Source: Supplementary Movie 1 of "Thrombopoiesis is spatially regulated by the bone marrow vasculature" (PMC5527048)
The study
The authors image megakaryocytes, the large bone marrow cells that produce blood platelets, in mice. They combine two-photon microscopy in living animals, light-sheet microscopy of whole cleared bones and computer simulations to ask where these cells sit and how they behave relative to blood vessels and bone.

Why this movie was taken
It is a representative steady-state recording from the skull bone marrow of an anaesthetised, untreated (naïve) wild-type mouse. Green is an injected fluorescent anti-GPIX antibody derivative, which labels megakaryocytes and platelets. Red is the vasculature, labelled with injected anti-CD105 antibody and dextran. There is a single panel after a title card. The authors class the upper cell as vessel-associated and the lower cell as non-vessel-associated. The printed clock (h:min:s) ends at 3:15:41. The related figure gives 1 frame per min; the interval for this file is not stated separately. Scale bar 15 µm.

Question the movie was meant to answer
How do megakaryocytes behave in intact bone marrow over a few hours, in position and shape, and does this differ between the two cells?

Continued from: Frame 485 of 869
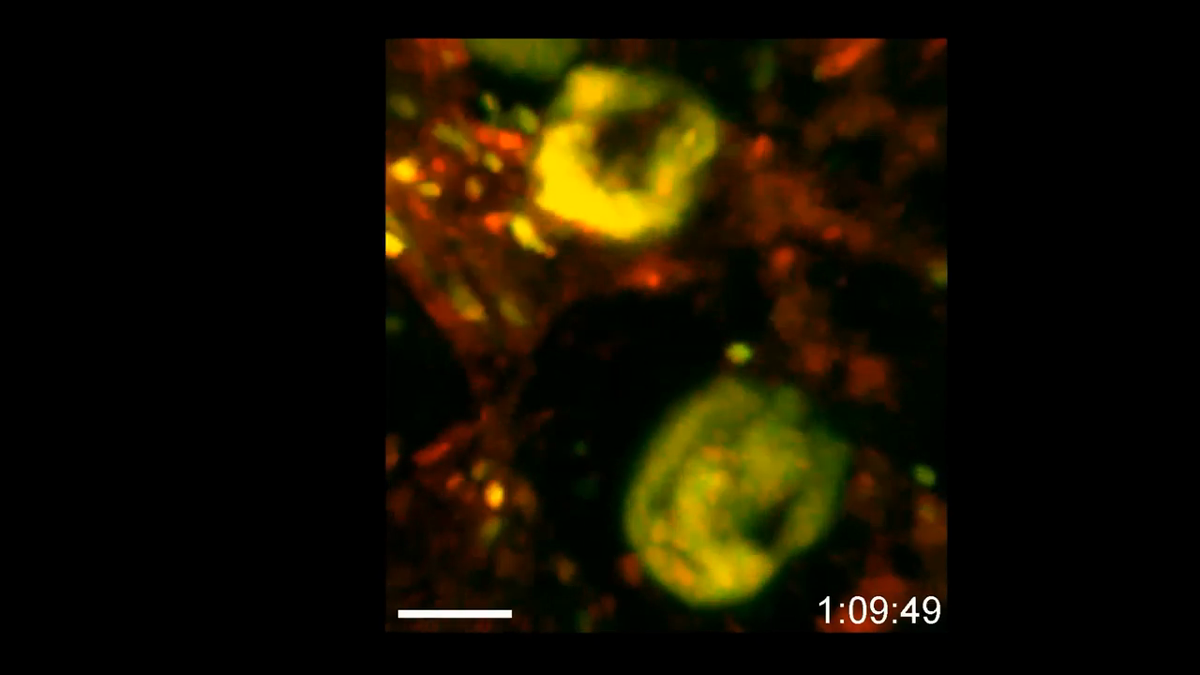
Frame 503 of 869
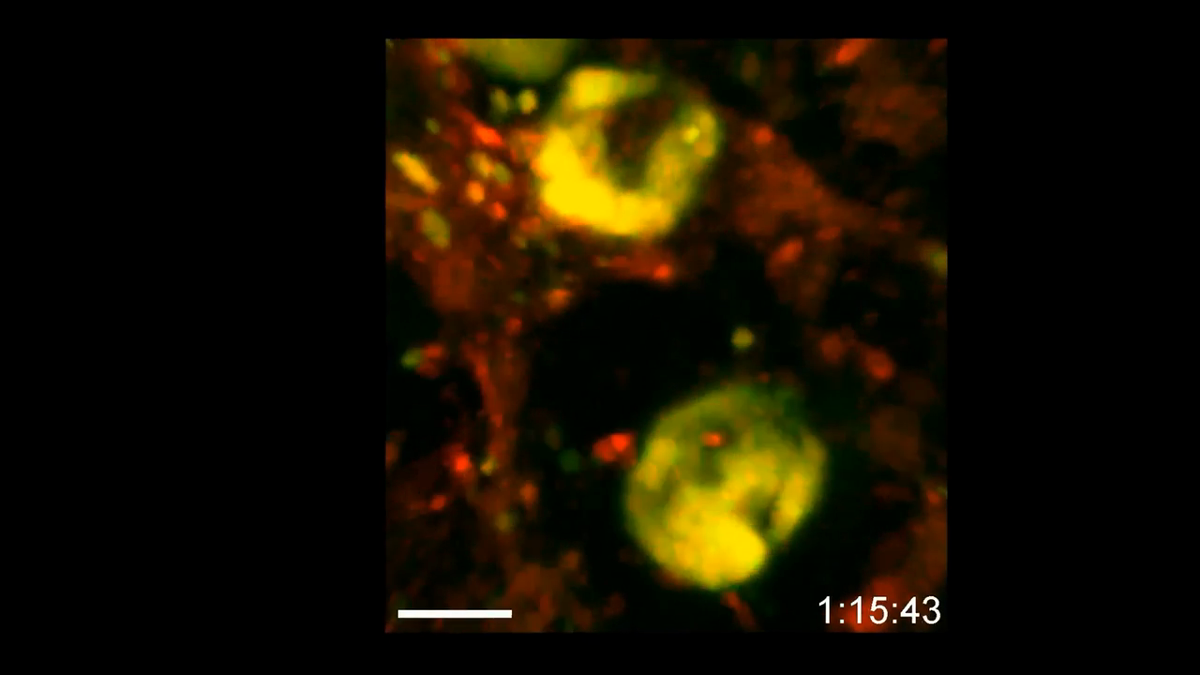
Neither megakaryocyte leaves its niche, but the lower, non-vessel-associated cell abruptly presents a smaller, rounder profile. About 29 by 31 µm at 1:10:48, it measures roughly 26 by 24 µm at 1:12:46, then partly recovers, while the upper cell stays about 24 µm wide against the sinusoid. Contraction is possible, but the lower sinusoid branch becomes more continuous in the same step, so a shift to another level of the marrow is likelier. The cell's GPIX-rich lobe of about 7 µm then stands out beside the dark cleft, probably membrane reserve next to the nucleus.

By 1:15:43 a small spot of vascular-channel signal lies within this cell's profile, while a larger one appears at its edge. Their joint arrival fits marrow cells or vessel pieces entering the plane better than sudden uptake.

The small GPIX-positive body now sits 4–5 µm away, largely because the cell's outline recedes, so the wider gap is weak evidence of release. In the sinusoid, the tapered body near the upper cell is gone within a minute.

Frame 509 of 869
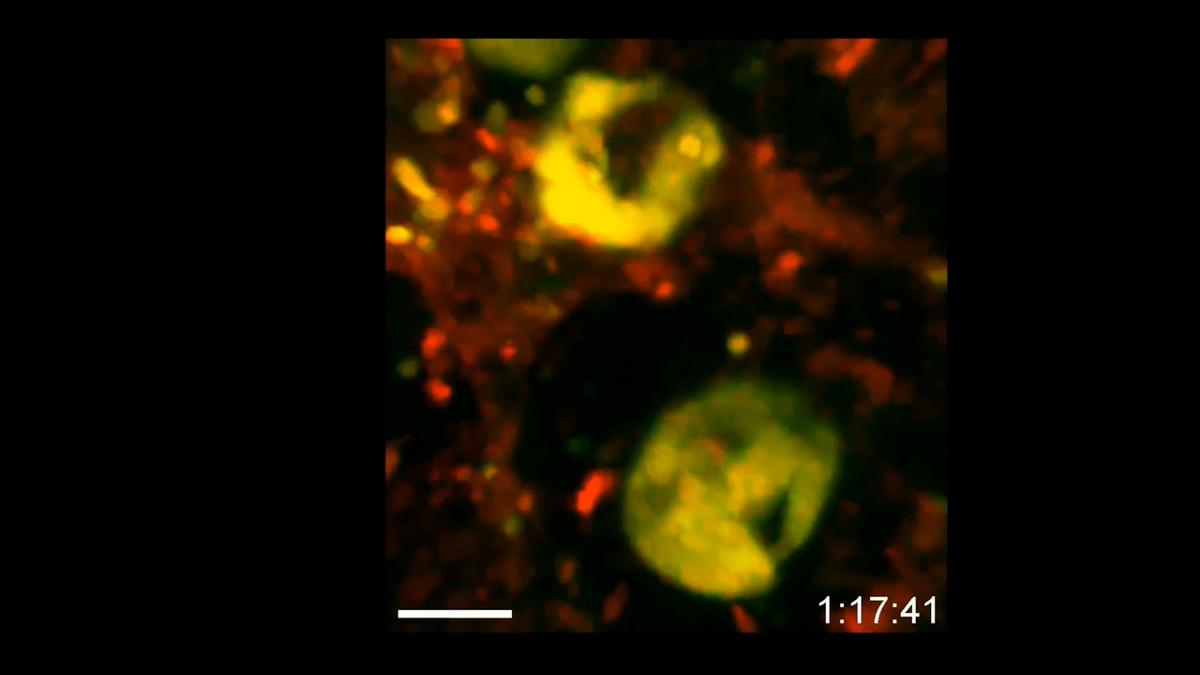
Both megakaryocytes stay in their niches, and the lower cell regains most of its earlier size, about 28 by 29 µm, without extending a process. Its GPIX-rich lobe loses contrast, its dark cleft sharpens and the vascular-channel spot inside its profile nearly vanishes. All this arises within two minutes, since the 1:16:42 image looks like a repeat. Such a joint, reversible change supports a focal shift over contraction, and argues further against uptake. The small GPIX-positive body persists, but its gap narrows to about 3–4 µm as the outline expands, weakening the case for release.

Strongly vascular-labelled material beside this cell reappears about 6 µm away, elongated. It could be a motile phagocyte carrying label, or another object entering focus.

In the sinusoid, dark rounded gaps a few micrometres wide now interrupt the vascular signal at the branch, probably blood cells excluding dextran. An elongated GPIX-positive body keeps its position and orientation while its neighbours change, as an adherent platelet or fragment would.

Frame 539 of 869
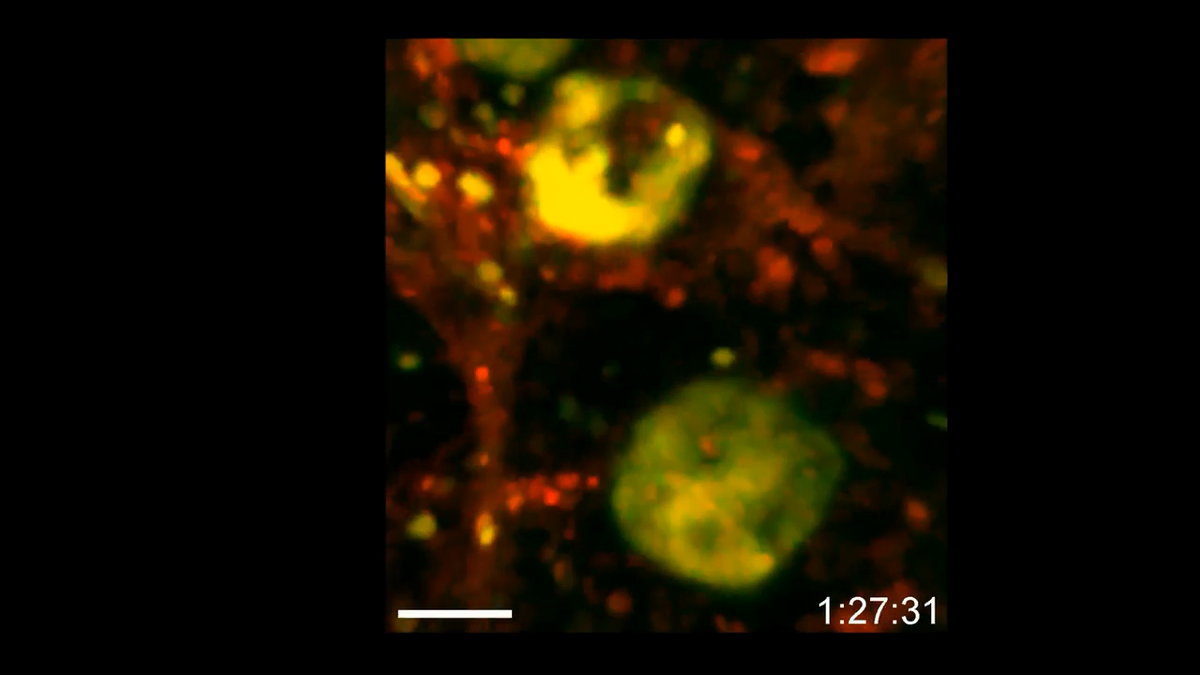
Both megakaryocytes still hold their niches without a visible protrusion, while the most active cell nearby is probably a phagocyte. The compact, strongly vascular-labelled object beside the lower cell reaches that cell's edge by 1:20:38, becomes a granular cluster by 1:22:36, and is a row of spots about 12 µm long by 1:27:31. A macrophage holding dextran or antibody in endosomes and extending a process would look like this, which strengthens my earlier phagocyte reading, though focus could be revealing different parts of it.

The lower cell's dark cleft nearly disappears as the neighbouring sinusoid branch becomes a continuous tube, again favouring a focal shift over nuclear movement. The small GPIX-positive body now lies only about 2 µm from this cell, so release looks less likely still.

In the sinusoid, many elongated GPIX-positive bodies appear together at 1:22:36 and most are gone two minutes later. That fits a passing group of platelets or fragments; none is seen leaving the upper cell.

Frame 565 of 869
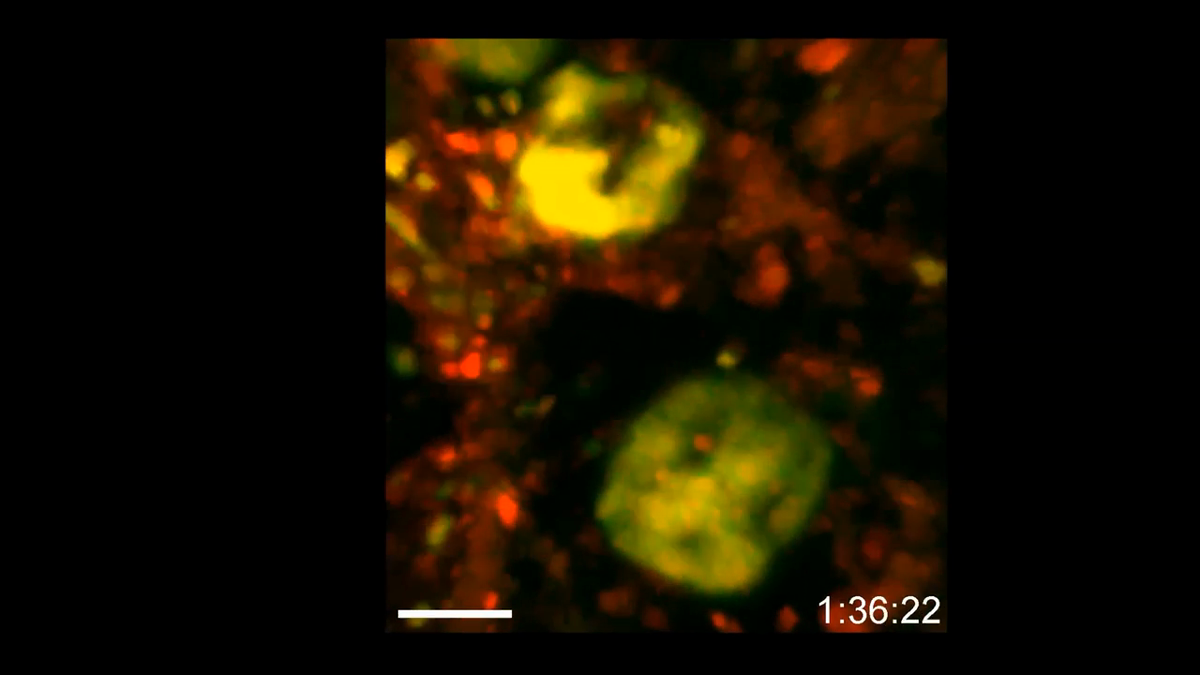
Both megakaryocytes keep their niches and roughly their sizes past 1.5 hours, again without a visible protrusion. They shift together by only 1–2 µm, as drift would, and the upper cell's dense GPIX crescent, probably a membrane-rich region, persists.

Material around them turns over far faster. Two GPIX-positive bodies in the sinusoid are gone by 1:30:28, and a pair at the branch at 1:31:27 (image repeated at 1:32:26) is not recognisable there at 1:33:25.

In the unlabelled gap beside the lower cell, vascular-labelled granules stay in view in each distinct image while regrouping: a row, then scattered spots, then at 1:33:25 a straight, banded strand about 7 µm long touching that cell, and by 1:36:22 a compact body near the branch. Continuous, shape-changing movement of this kind strengthens the phagocyte reading, with label-filled endosomes marking an otherwise unseen cell, though the strand's straight form may come from motion during the scan and more than one cell could be involved.

By 1:36:22, bright vascular-labelled, GPIX-poor bodies crowd the sinusoid and branch. These could be endothelial or phagocytic cells storing label, although the branch's lost tubular outline suggests a focal shift contributes.

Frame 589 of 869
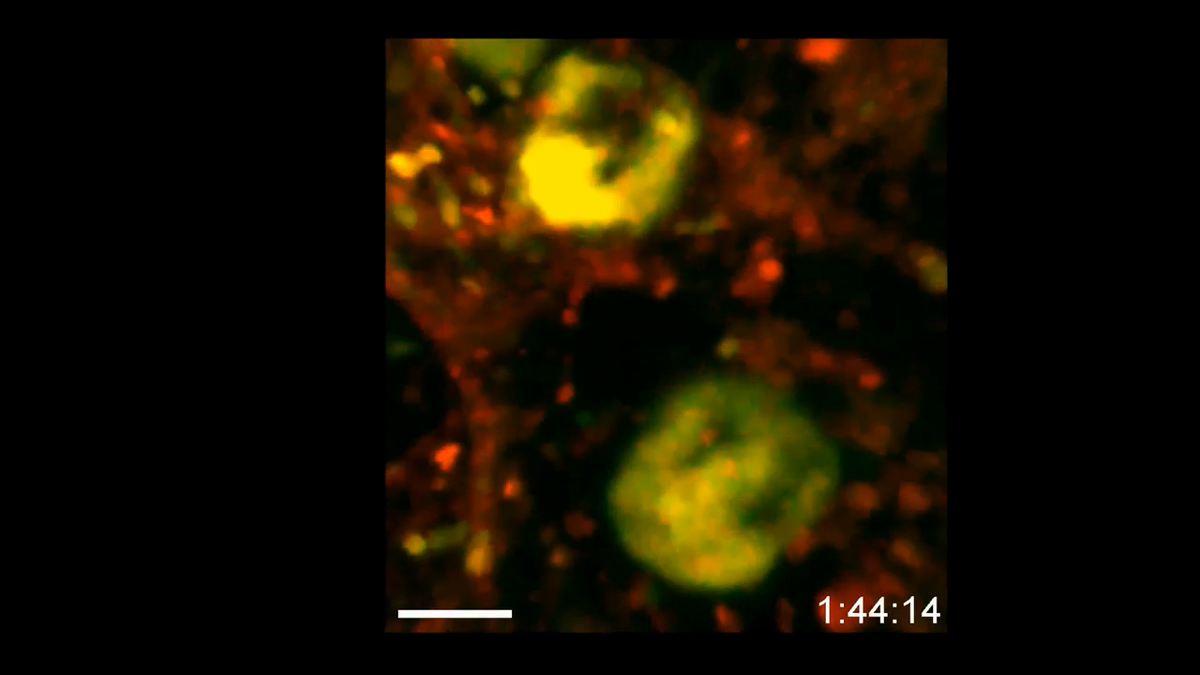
Both megakaryocytes remain in their niches, about 24 and 30 µm wide, but a proplatelet-like fragment now seems to travel slowly through the sinusoid. A curved GPIX-positive strand, cut off by the field edge at 1:36:22, is about 11 µm long at 1:38:20 and has shifted roughly 4 µm toward the branch by 1:40:18, the next distinct image, with its curve and length intact. It is gone a minute later. A scan trace would hardly keep its shape like this, so a real fragment is likely, perhaps dragging along the wall or held in slow flow. It never joins the upper cell, so it probably came from a megakaryocyte outside the view.

A 6 µm strand just clear of the upper cell's lower flank is faint at 1:43:15 and clearer at 1:44:14, too little to call release.

The branch regains its tubular outline as the vascular-labelled bodies thin out, favouring focus over phagocyte crowding. At 1:43:15 and 1:44:14, however, small vascular-labelled bodies stand at the sinusoid's margin facing the unlabelled marrow, perhaps another label-carrying cell. The small GPIX-positive body near the lower cell dims but stays put.

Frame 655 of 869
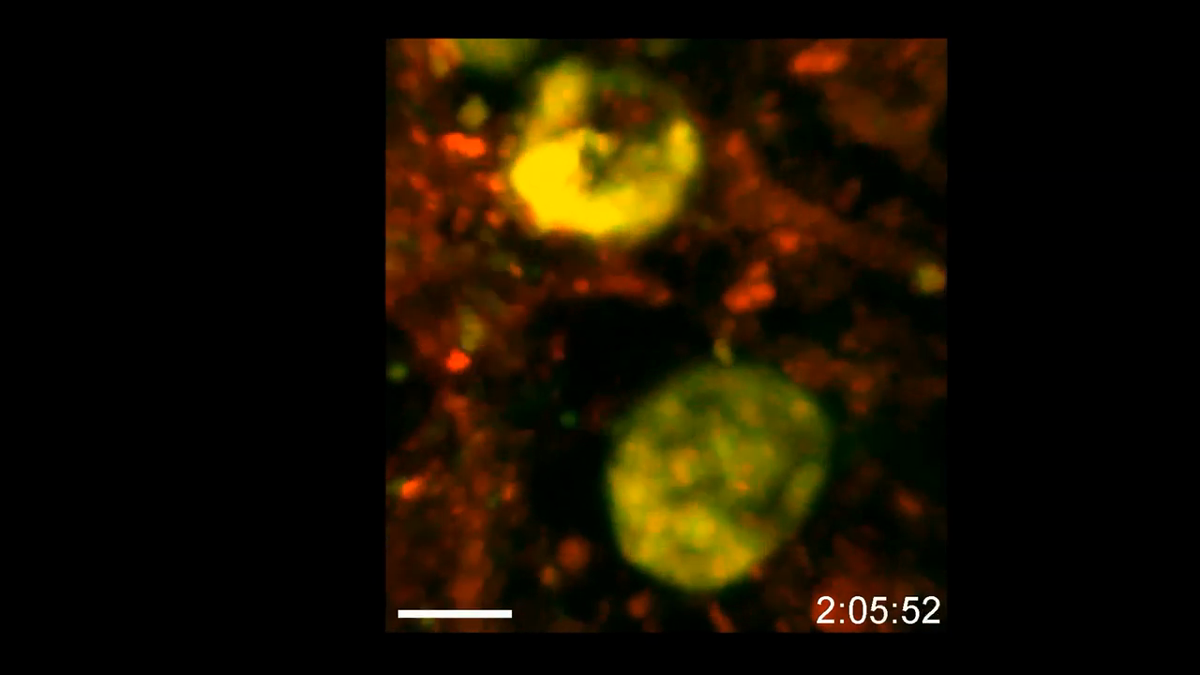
Both megakaryocytes pass two hours in their original niches while a probable phagocyte wanders through the marrow between them and the sinusoid branch. At 1:45:13 an elongated vascular-labelled body about 6 µm long lies in the unlabelled gap; it becomes a granular cluster deeper in the gap by 1:48:10, rearranges there for several minutes and is gone by 1:57:01. It does not reach the lower cell. A macrophage or other leukocyte with label-filled endosomes would look like this.

The megakaryocytes' interiors change more than their positions. In the upper cell, a GPIX-rich knob juts into the dark, probably nuclear, region by 1:58, is hooked by 2:01:56 and recedes by 2:05:52. Demarcation membrane shifting between nuclear lobes could do this, as could a changing focal plane. A pointed corner of 1–2 µm on its sinusoidal side at 2:01:56 soon blunts, so it is no proplatelet. The lower cell's dark cleft gives way to mottled GPIX signal after 1:58, as the branch loses its tubular outline. Earlier the cleft faded as the branch became continuous, so internal rearrangement stays possible. The small GPIX-positive body now looks elongated and touches this cell, arguing further against release.

At 1:51:07 a curved, roughly 15 µm proplatelet-like strand lies in the sinusoid, unconnected to the upper cell, and is gone a minute later.

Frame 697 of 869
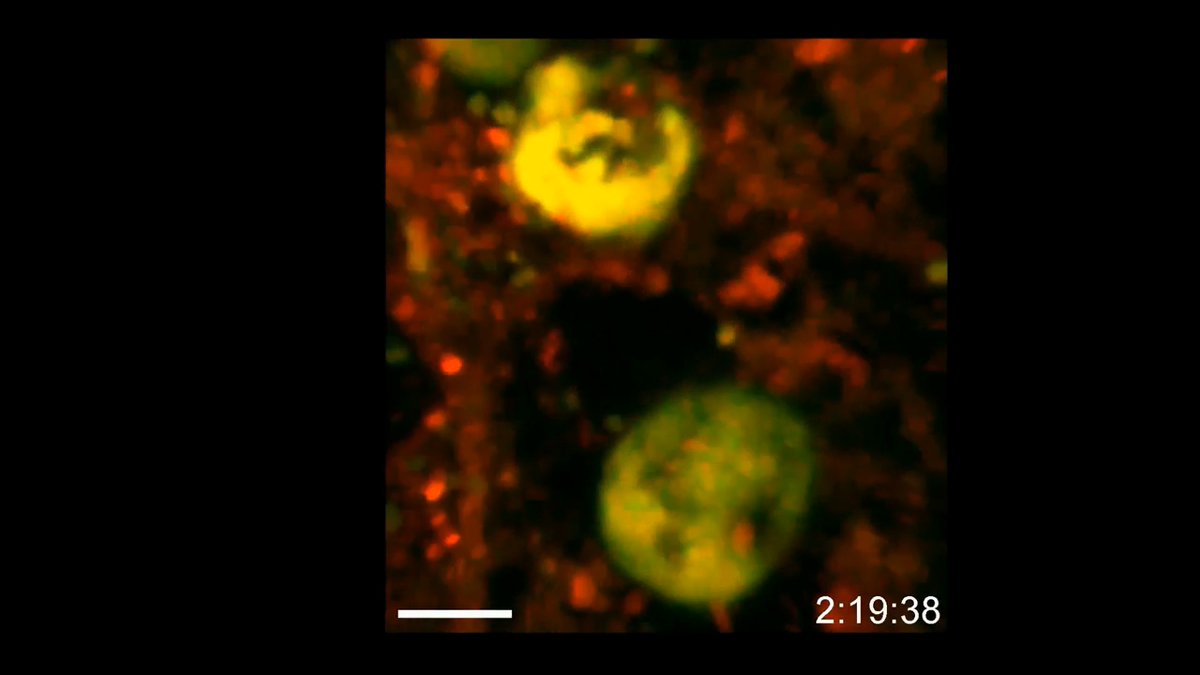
Platelet-lineage strands surge through the sinusoid, while both megakaryocytes stay in their niches without a lasting protrusion. A GPIX-positive strand about 16 µm long lies near the field edge at 2:11:46, and at 2:12:45 one about 17 µm long with a constriction has moved toward the branch, resembling a proplatelet with a swelling or two strands end to end. It is gone by 2:13:44, and a curved strand of 12–14 µm follows at 2:16:41. None joins the upper cell, so they probably came from upstream.

The upper cell's sinusoidal corner is pointed again at 2:12:45. At 2:13:44 a GPIX-positive body about 4 µm long abuts it and a minute later is gone; several rounded bodies line the same side at 2:16:41 and are gone by 2:19:38. Small buds being shed would do this, but no neck or tether is visible, so platelets touching the cell in passing are as likely.

Inside this cell, GPIX-rich material progressively narrows the dark region to an irregular cleft while the outline barely changes, making internal membrane rearrangement more plausible than before.

The lower cell's outline shifts about 2–3 µm away from the upper one, leaving the small GPIX-positive body behind by 5 µm. A tilted focal shift could do this. A vascular-channel spot persists within its profile from 2:14:43, perhaps an enclosed or overlying cell.

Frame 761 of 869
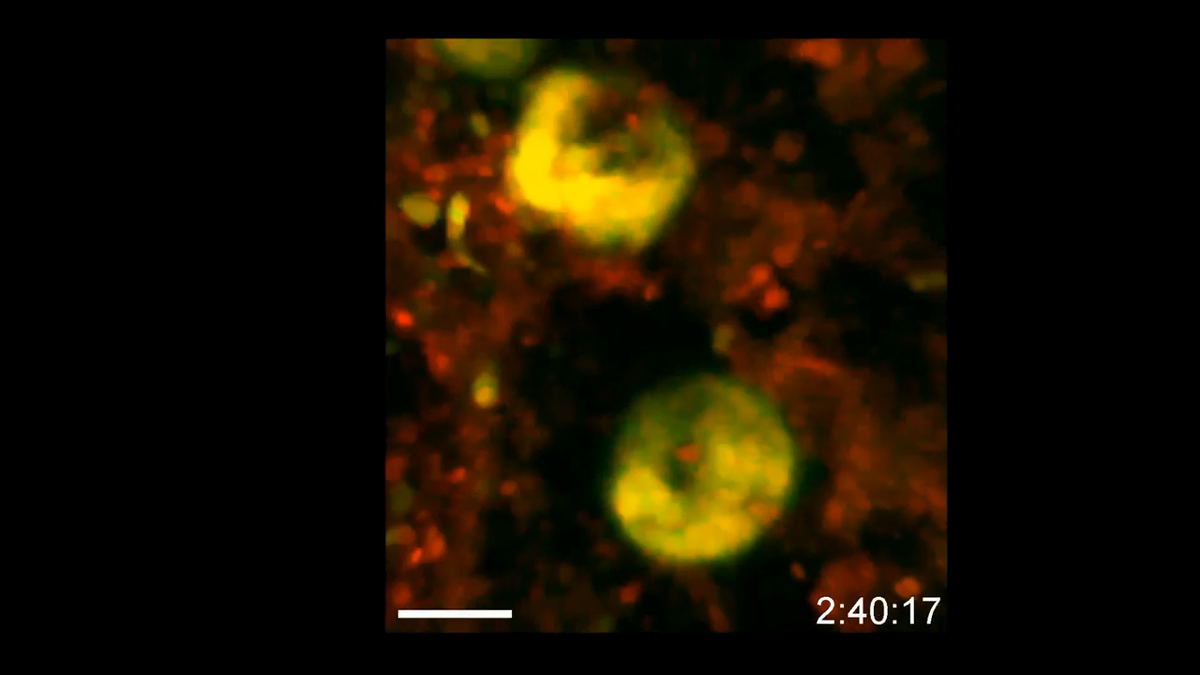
Both megakaryocytes keep their niches beyond 2 h 40 min without extending a process, but label-carrying cells are active around the lower one and perhaps press into it. The vascular-labelled spot in its profile elongates at 2:22:35 beside a dark pocket in the margin, shifts about 3 µm outward and lies at the cell's edge by 2:29:28 as the pocket fills. A leukocyte or macrophage indenting the megakaryocyte, or leaving it (emperipolesis), could do this; in culture, neutrophils take from minutes to over an hour to cross a megakaryocyte (PMC6494422), so the timing fits, but one optical plane cannot separate being inside from lying over it. A second, smaller spot stays deeper in from 2:22:35, perhaps a lysosome or enclosed material. From about 2:24 to 2:30 another granular vascular-labelled body changes shape in the unlabelled gap toward the branch, probably a phagocyte passing through.

The lower cell drops from about 30 to 26 µm across after 2:38:19, as the upper cell's dark cleft blurs open. This favours focus over contraction and weakens my case for internal rearrangement in the upper cell.

In the sinusoid, a burst of small GPIX-positive bodies at 2:22:35 has largely gone two minutes later, and aligned strands about 9 µm long appear at 2:34:23. At 2:40:17 a swollen body with a thin tail, about 10 µm long and proplatelet-like, lies free of the upper cell.

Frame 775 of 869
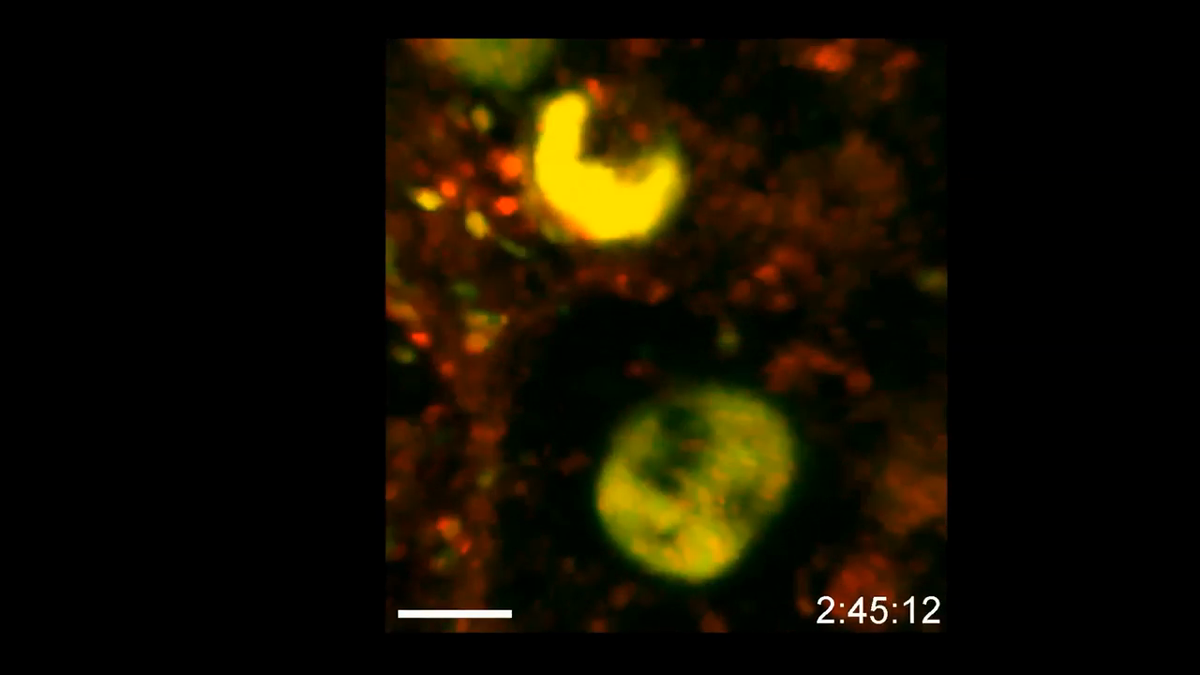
Both megakaryocytes hold their niches past 2 h 45 min, and neither extends a visible process. Between 2:44:13 and 2:45:12 the upper cell changes from about 24 to 20 µm wide, becoming a sharp GPIX-rich horseshoe around its dark, probably nuclear, region. In the same minute the lower cell widens slightly, its bright peripheral crescent gives way to mottled GPIX signal, and more of a third GPIX-positive cell, probably another megakaryocyte, shows at the field edge. A shift in optical plane explains these joint changes better than contraction. The horseshoe's thick side faces the sinusoid, so membrane reserve may be polarised toward the vessel; but the lower cell, away from that vessel, has carried its denser GPIX on the same side until now, so a shared labelling or optical bias is as likely.

A vascular-labelled body about 4 µm wide touches the lower cell's edge in three images from 2:42:15 to 2:44:13, then is gone; the spot inside the profile merely dims. The first could be a passing leukocyte, but neither shows uptake or exit.

In the sinusoid, the tailed fragment is gone by 2:43:14, and several new GPIX-positive bodies are present by 2:45:12, with none seen budding from the upper cell.

